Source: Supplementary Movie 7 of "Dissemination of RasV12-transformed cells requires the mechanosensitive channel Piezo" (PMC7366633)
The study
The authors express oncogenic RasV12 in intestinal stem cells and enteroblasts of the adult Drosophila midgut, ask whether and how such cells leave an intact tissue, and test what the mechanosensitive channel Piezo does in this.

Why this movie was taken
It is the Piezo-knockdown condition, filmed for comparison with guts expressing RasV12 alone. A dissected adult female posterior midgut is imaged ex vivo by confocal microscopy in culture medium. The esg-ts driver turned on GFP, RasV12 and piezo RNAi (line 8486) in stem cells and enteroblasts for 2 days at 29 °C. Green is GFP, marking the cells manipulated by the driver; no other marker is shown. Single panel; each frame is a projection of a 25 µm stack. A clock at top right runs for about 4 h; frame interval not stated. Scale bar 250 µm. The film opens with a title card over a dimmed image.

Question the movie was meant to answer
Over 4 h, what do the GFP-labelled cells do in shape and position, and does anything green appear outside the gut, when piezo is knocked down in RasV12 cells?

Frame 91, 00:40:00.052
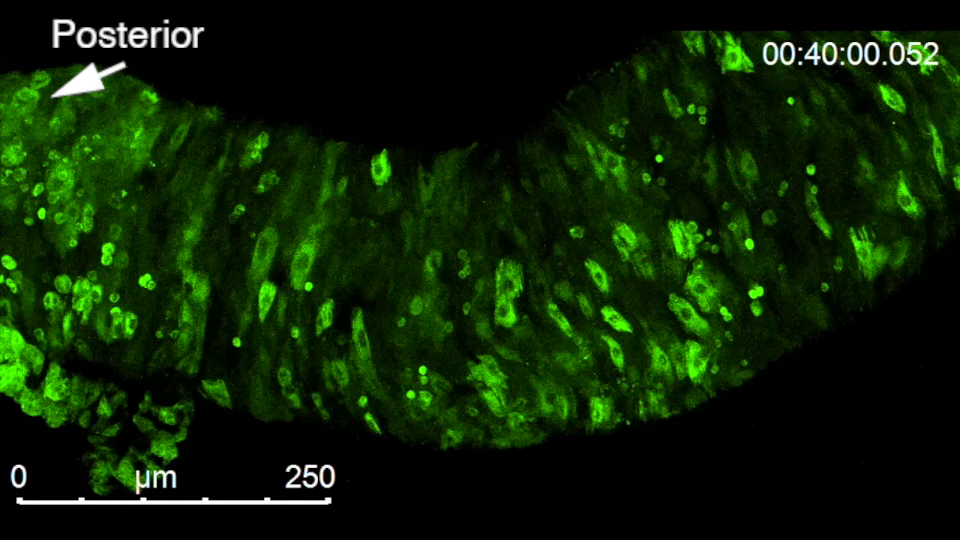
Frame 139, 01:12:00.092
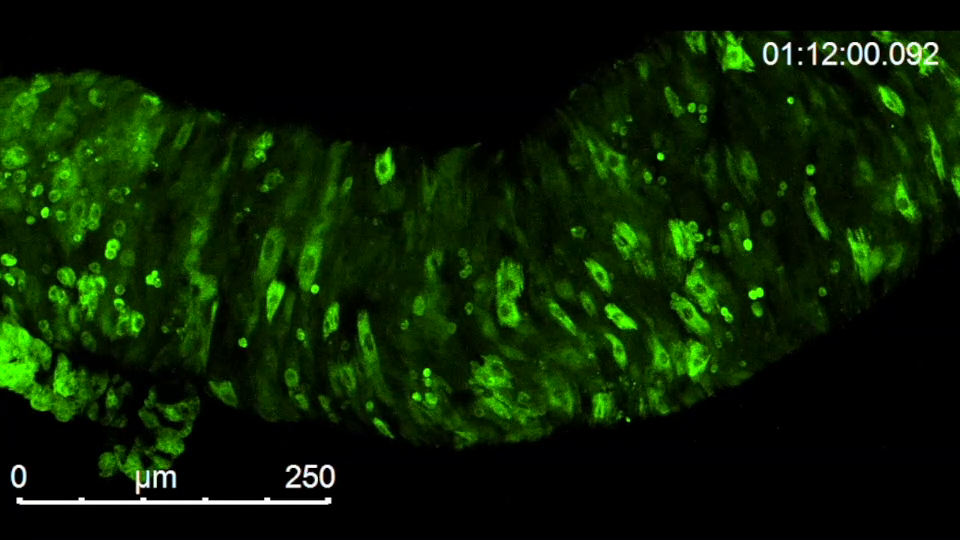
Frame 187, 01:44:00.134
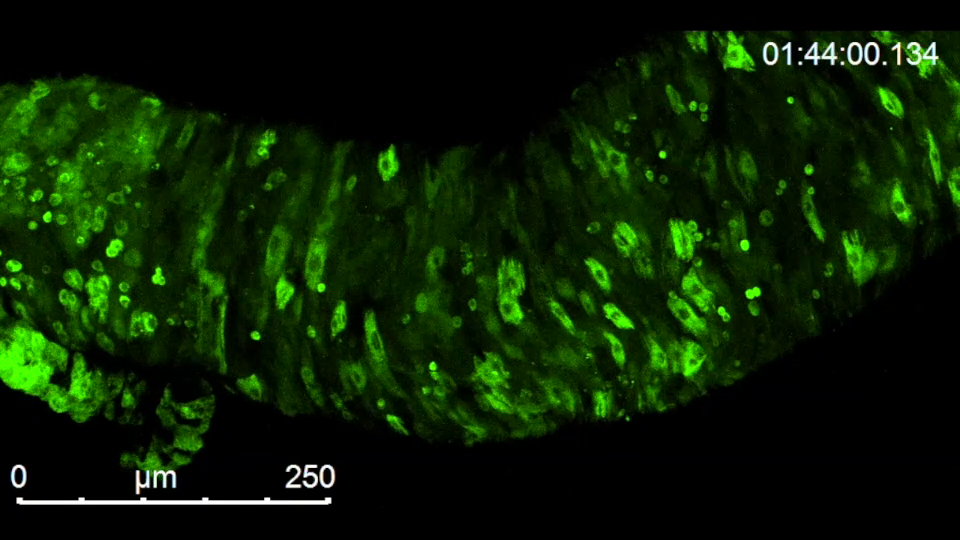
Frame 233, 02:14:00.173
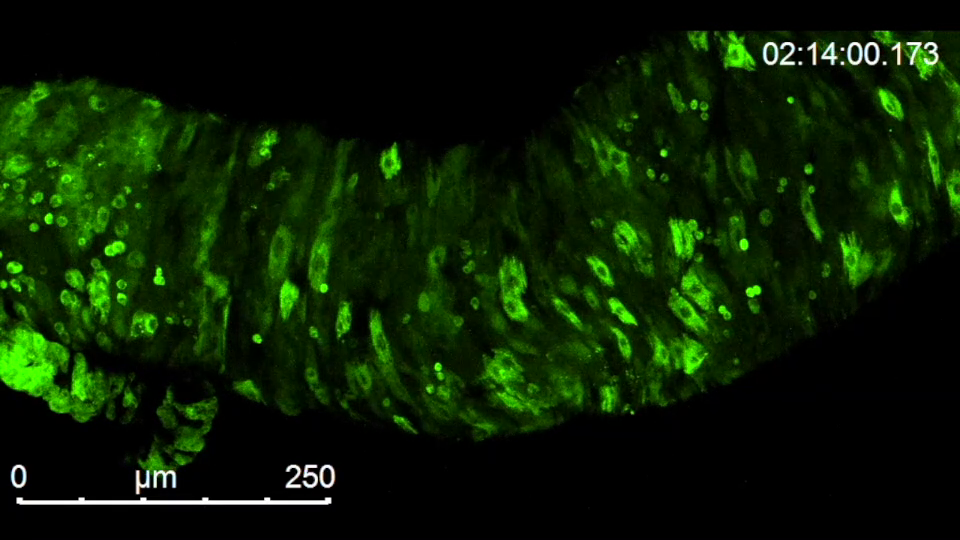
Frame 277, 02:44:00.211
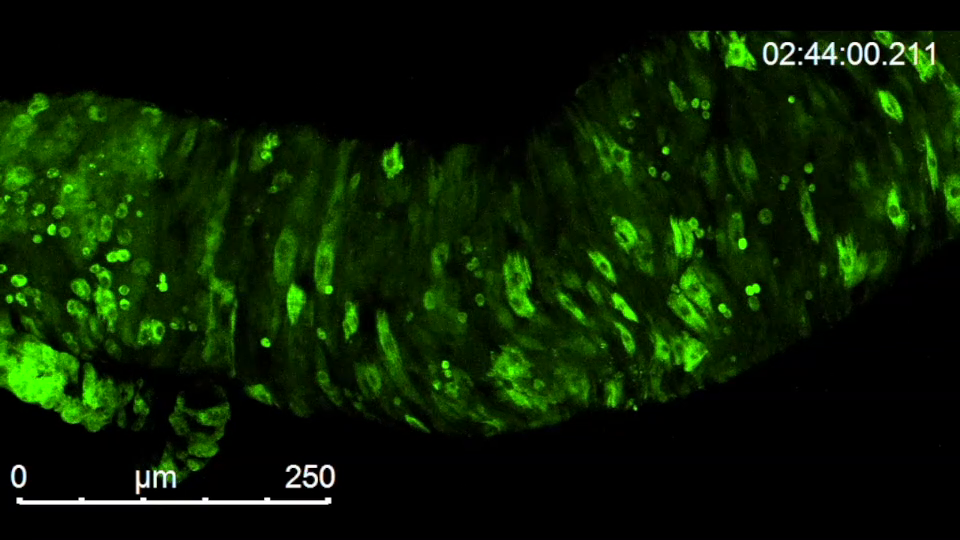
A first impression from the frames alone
A joined pair of round cells turns by close to a right angle, opposite to the rotation of the wall around it. Seen: the pair lies around the circumference until about 1 h, then turns smoothly to lie along the gut axis by about 2 h 50 and stays there. The cells remain joined. The turning sense is clear: the concave-side cell moves toward the bend. The wall shears the other way, because convex-side cells move farther toward the bend and the posterior end swings toward the convex side; both should rotate a passively embedded pair in the opposite sense. Turning continues around 2 h 14, when the wall barely moves. The gap to the dim neighbour also seems to widen from roughly 12 to 20 µm, although the direction to it hardly changes. My notes attributed this turn mainly to shear, and the sign argues against that. Inference: the pair may be rotating actively, for example through cortical or adhesive remodelling of recent sisters, or it may be loosely held (perhaps apically displaced) and rolled between sliding layers.

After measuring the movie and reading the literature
A cell pair turns as its neighbours slide
In one cultured fly gut carrying cancer-like cells, one touching pair of round cells turned by about 80 degrees against the turning of the gut wall, and several small round cells beside it slid past the wall in the same two hours, so the pair may have been swung round rather than turning itself.

What cannot be settled comes first. The movie is one green projection, so depth, anchorage and force are untested, and this is one pair in one gut. A smooth sliding field of the neighbouring round cells predicts only 5° of turn, which counts against simple transport.

The turn itself is real. Two joined round GFP cells lie across the gut at 54 min (84°) and along it by 2 h 50 (3-6°), then stay. A separate fit started mid-turn agrees (range 82°). The first reader's sign argument holds: surrounding tissue would turn the pair 4-9° the other way, and between frames 187 and 233 it barely moves while the pair turns 28°. The pair also tips in depth: projected spacing falls from 11.6 to 6.9 µm and recovers to 9.7 µm.

The 'wall' hides two behaviours. Relative to six larger cells, 7 of 7 hand-chosen small round neighbours slip posteriorly, though only 4 of 7 exceed the worst error of the wall cells themselves. The two members of the pair slip unequally: the concave-side cell by about 5 µm, the convex-side cell by about 16 µm. The latter resembles the three nearest convex-side round cells (20, 15 and 17 µm, same direction). The growing gap to the dim neighbour is mostly this cell leaving: 11.6 to 25.2 µm, against 14.0 to 17.8 µm for its partner. During the wall's pause the three neighbours and this cell still slip 3.4-4.2 µm, the partner 0.8 µm. Those small values are near the tracking error of up to 2.9 µm.

I therefore favour, at about even odds, a pair swung by uneven slip of loosely held round cells, which was the reader's second alternative. One measurement spoils a clean boundary: a round cell beside the concave-side partner slips 9 µm, more than the partner does. Slip and turn coincide, and either may drive the other. Active rolling and crawling together remain about as plausible as two in five.

No other pair turned this far among those followed reliably: 0 of 4 here, 0 of 4 in RasV12 alone and 0 of 2 in the Cortactin movie. The largest credible turns were about 35°. These numbers are too small to tie the event to piezo.

The source paper's live imaging measures blebs, vesicles, exits and single-cell outlines, not turning or slip; it reports RasV12 cells detached from muscle and shed into the lumen. Mobile sister pairs in explants are known, as are re-orienting mitoses and migrating stem cells. What remains new is one followed pair.

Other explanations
1. Active rotation of the pair by cortical or adhesive remodelling, about 20%. For: opposite to the wall field, not explained by the smooth round-cell field, smooth, stops on a plateau; ring top does not fit a clean slip boundary. Against: three round neighbours move like B at the same times; one pair only.
2. Crawling of B or of several small round cells around A, about 18%. For: ISCs migrate after damage (PMC8660829) and sibling progenitors move within the epithelium (PMC9578704). Against: no protrusion seen on B at this resolution. Not excluded.
3. Passive rotation with the averaged wall, about 3%: wrong sign, +4 to +9° against -80°.
4. Tilt or projection alone, about 5%: tilt is real (spacing dips to 6.9 µm), but fixed-plane tilt cannot sweep azimuth through 80° with both cells visible.
5. Replacement, tracking or display error, about 4%: both rings visible throughout; two independent starts agree to within a few degrees.

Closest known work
Nearest: PMC9578704 (opened by passages): explant midgut including RasG12V; sisters stay in contact about 3-5 h, move within the epithelium, and the orientation difference between sibling types is lost after cytokinesis. Same: mobile progenitor pairs in explants. Left as new: a followed ~80° turn of one joined pair, opposite to the local wall, with neighbour slip.
PMC6277200 (opened by passages): mitotic stem cells re-orient, 8/10 by >=15°, 4/10 by >=30°, not timed with peristalsis; a dividing cell's axis over 30-60 min, not a joined pair over 2 h.
PMC8660829 (opened by passages): ISCs migrate with lamellipodia after infection; no pair turning in those passages.
PMC7366633 (source): delamination, no rotation.
PMC5702049 (abstract only): sister separation in intestinal organoids.

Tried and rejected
Template tracking of the pair itself gave -38° because templates drifted; replaced by two-disc fits. Slip relative to the mean wall displacement overstated some values because the wall has a gradient; replaced by an affine wall fit. Of eight other doublets fitted in this movie, four fits were unstable (D5, D6, D9, D10) and unused; the four usable ones turned -36, +35 and under 10° twice. Automated doublet search (a check returned nothing) missed the known pair and mostly caught features of clusters or long cells, so its negatives do not count. In a check the RasV12 +39° pair includes a 30° jump between images and looks steady by eye, so it is probably fit error; two seeded pairs were lost. Averaged wall shear rejected on sign. Smooth round-cell flow as a full explanation rejected. Searches: checks.

